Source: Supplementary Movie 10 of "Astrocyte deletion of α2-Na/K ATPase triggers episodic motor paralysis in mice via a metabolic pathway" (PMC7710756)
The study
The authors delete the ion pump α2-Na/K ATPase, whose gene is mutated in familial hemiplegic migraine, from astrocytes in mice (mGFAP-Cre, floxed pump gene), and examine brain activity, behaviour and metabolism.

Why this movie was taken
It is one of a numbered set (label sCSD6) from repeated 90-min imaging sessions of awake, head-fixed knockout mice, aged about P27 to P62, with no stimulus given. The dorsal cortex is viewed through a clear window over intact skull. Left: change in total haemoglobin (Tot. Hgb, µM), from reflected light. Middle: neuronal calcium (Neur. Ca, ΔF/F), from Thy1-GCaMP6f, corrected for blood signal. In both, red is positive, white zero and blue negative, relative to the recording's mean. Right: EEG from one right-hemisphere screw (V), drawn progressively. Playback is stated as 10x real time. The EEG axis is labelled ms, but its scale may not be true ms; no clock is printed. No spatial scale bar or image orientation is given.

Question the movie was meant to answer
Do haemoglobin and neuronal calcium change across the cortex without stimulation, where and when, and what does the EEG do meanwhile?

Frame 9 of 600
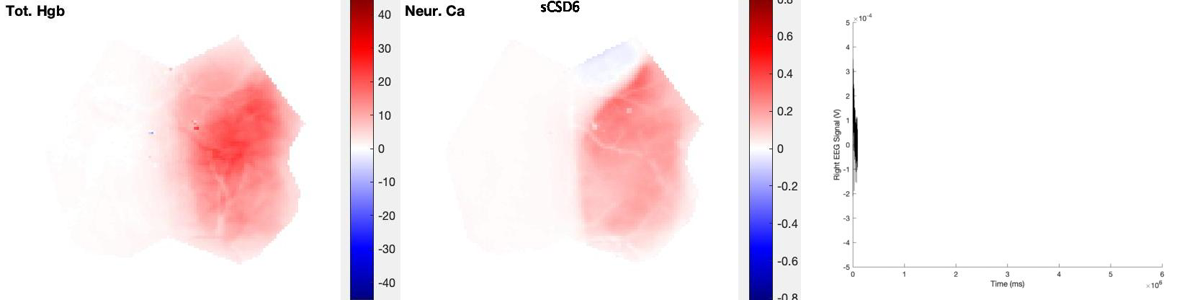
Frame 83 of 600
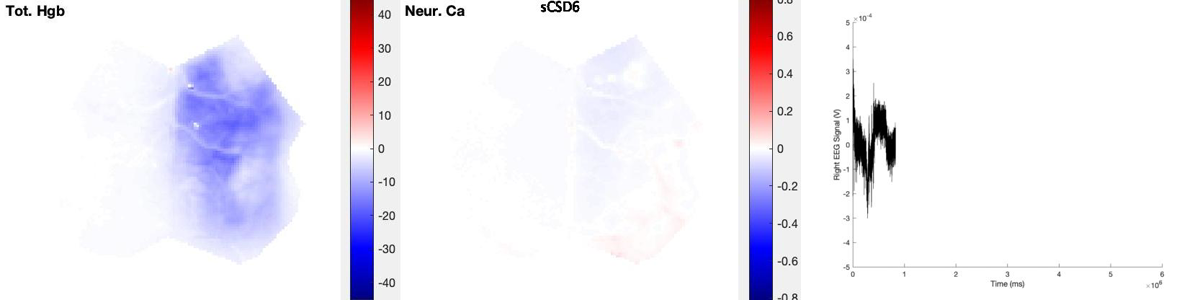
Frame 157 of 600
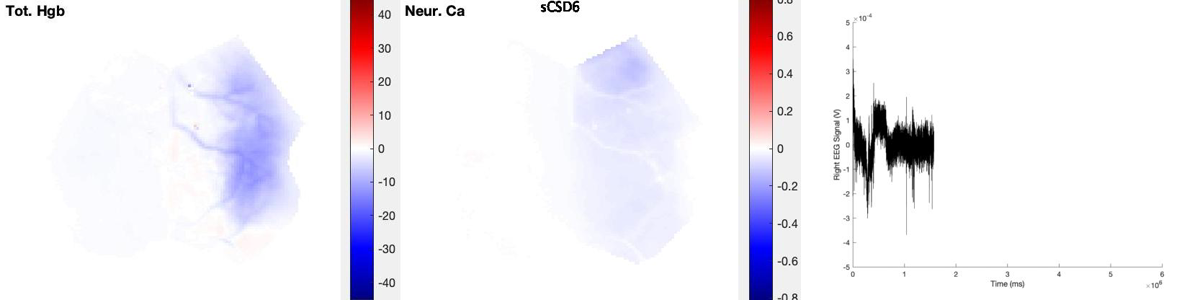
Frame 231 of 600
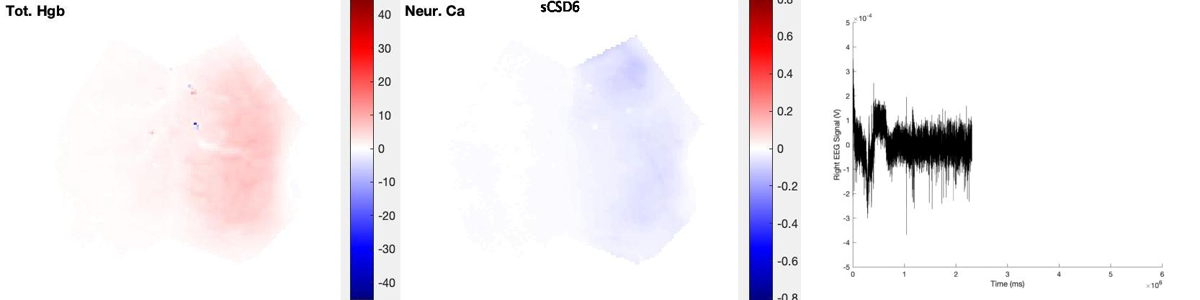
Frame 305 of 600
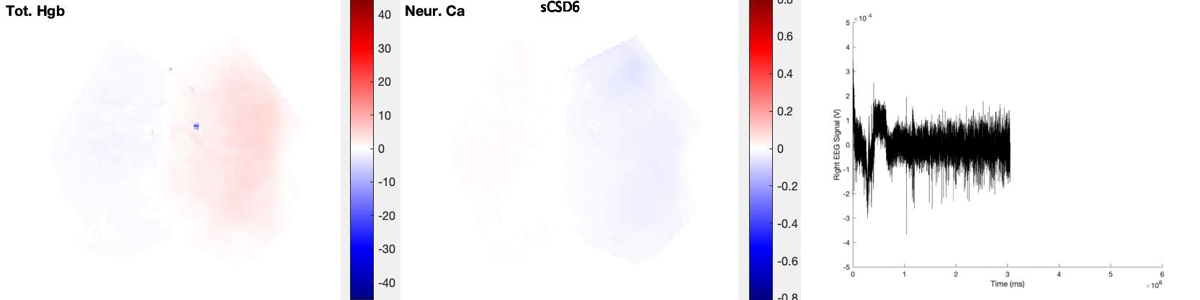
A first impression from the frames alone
Unprovoked one-sided spreading depolarization with a blood-volume sequence and EEG shift. Frames show a sharp neuronal calcium front entering the last uninvaded patch with no stimulus. The calcium surge peaks near 0.45 above the mean around frame 25, and depletion of 10-15 µM below the recording mean follows. The EEG sinks, then overshoots and narrows. Spreading depolarization in rodents usually needs a trigger, so a spontaneous event in an awake mouse is notable. Impaired astrocyte potassium and glutamate clearance is a plausible inferred cause, but neither substance is measured and this movie has no control.

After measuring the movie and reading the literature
Spontaneous spreading depression wave, already reported by authors
In an awake mouse lacking an astrocyte ion pump, a slow wave of nerve-cell activation crosses one half of the cortex with no stimulus given, followed by a long fall in blood volume and a brain-wave shift, and the authors already identify, tabulate and plot this exact event.

What cannot be tested comes first. The onset is not filmed: about 69% of the affected area is already active at frame 1. No local DC potential, potassium or glutamate was recorded, and no control movie is supplied. So this movie shows a wave, not what started it or why.

The wave itself is as the first reader described. A sharp calcium front enters the last quiet patch at the front of the right hemisphere, where calcium climbs from about -0.09 to 0.45-0.48 dF/F by frames 19-22. Haemoglobin falls from +23 to about -14 uM in the middle; 2 of 3 regions reach 10-15 uM below the mean, both after frame 100, and the third reaches only -8. The left side stays nearly flat. The EEG dips at about 27 s, sits high at 42-62 s with a trace about 30% narrower than late in the recording, and returns. 'Below the mean' is not 'below baseline': data are detrended and mean-subtracted. In sCSD7, with a quiet lead-in, the middle falls 28 uM from baseline.

Spreading depression is the explanation that fits all signals; depolarization is inferred. All 5 other CSD movies opened show a one-sided haemoglobin rise and fall, with calcium in 4 of 4 and EEG in 3 of 3 that record it. That is 6 events in 3 mice, three of them in one mouse. sCSD6 is not a re-cut of its sisters: planted overlaps were found in 3 of 3 runs (r 0.77-0.83), the real pairs gave 0.15 and 0.09.

The source paper already contains this. It tabulates sCSD6, plots its haemoglobin, calcium and EEG, fits its speed, and reports no events in 81 control hours. Spontaneous events in a hemiplegic migraine mouse had been published a year earlier in an Scn1a model. Potassium and glutamate clearance has slice support in another Atp1a2 mouse but is untested here; the authors favour serine and glycine and found bulk glutamate not significantly changed.

Two side notes, from one mouse. Both filmed onsets in M3 lie beside a right mask notch, probably the EEG screw; against a general rule, sCSD3 starts on the left and implanted controls had none. Fronts run obliquely in 3 of 3 M3 events, so Y-axis speed overstates normal speed about 1.4-2.1 fold; induced events were not re-measured.

Overall: real, correctly recognised, and already the paper's own result.

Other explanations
1. Seizure rather than CSD: about 2%. Against: slow single front, EEG narrowing rather than high-amplitude discharge, one ictal event in over 4000 mouse-hours.

2. Haemoglobin-correction or motion artefact in the calcium signal: under 2%. Against: sharp calcium front, calcium decays while Hb swings from +23 to -14, left side nearly flat under the same optics. A small posterior calcium shoulder about 40-50 s after alignment, in all three M3 movies, could still be residual Hb contamination.

3. sCSD6 is a re-cut copy of sCSD5 or sCSD7: under 1%. A positive control with a planted 68-s overlap plus noise was recovered in 3 of 3 runs at the right lag with r 0.77-0.83. The real pairs give r 0.15 (sCSD5, 532 s) and 0.09 (sCSD7, 77 s) at event alignment. Earlier scans gave chance maxima of 0.45-0.56 at 46-50-point overlaps. The anterior calcium peak is also about 5 s later in sCSD6.

4. Handling, light or screw injury as the local trigger in susceptible tissue: about 15%. For: sCSD5 and sCSD7 begin at the right lateral edge, about 35-40 px (roughly 1.2-1.3 mm, inferred scale) behind a right-sided mask notch that is probably the EEG screw (screw at right, -1 mm, 5 mm lateral). Against: sCSD3 starts anteriorly on the left, away from the screw, and sCSD4 is already anterior-left at frame 1; implanted controls had none. sCSD6 itself cannot be tested.

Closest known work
PMC7710756 (passages, Figs 2 and 3 and supplement opened): the same event; nothing in the stated finding is left as new.

PMC6952313 (opened), nearest independent paper: FHM3 Scn1a L263V mice, 50 spontaneous CSDs in 601 h in 9/24 mutants, 0/13 wild type, always V1 to M1. Same: spontaneous CSD in a hemiplegic migraine mouse, back to front. Differs: neuronal sodium channel gene, DC electrodes, no calcium or blood-volume imaging.

PMC4967947 (opened): Atp1a2 W887R heterozygous slices, slower K+ and glutamate clearance, more spontaneous CSDs in slices (5/31 against 1/21). Same gene; not in vivo.

PMC6240030 (opened): Atp1a2 G301R mice, awake, KCl-evoked CSD and epileptiform activity; evoked rather than spontaneous.

PMC10445687 (abstract only): spontaneous SDs in Scn1a-deficient mice. PMC3121757 (abstract only): first FHM2 knock-in.

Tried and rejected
Duplicate recording among sCSD5, 6 and 7: rejected with a working positive control. Colour-zero offset: first decode had +0.044 in calcium, corrected in a check. First origin estimate for sCSD7 was pulled by a stray pixel and replaced in a check. The automatic sCSD3 origin in a check landed on the right-hand side because background pixels crossed the threshold; I discarded it and judged the left anterior onset by eye from the frames. Movie 5 could not test the screw idea: the event already fills the right hemisphere at frame 1. GLT-1 and wide-field CSD searches gave nothing closer.

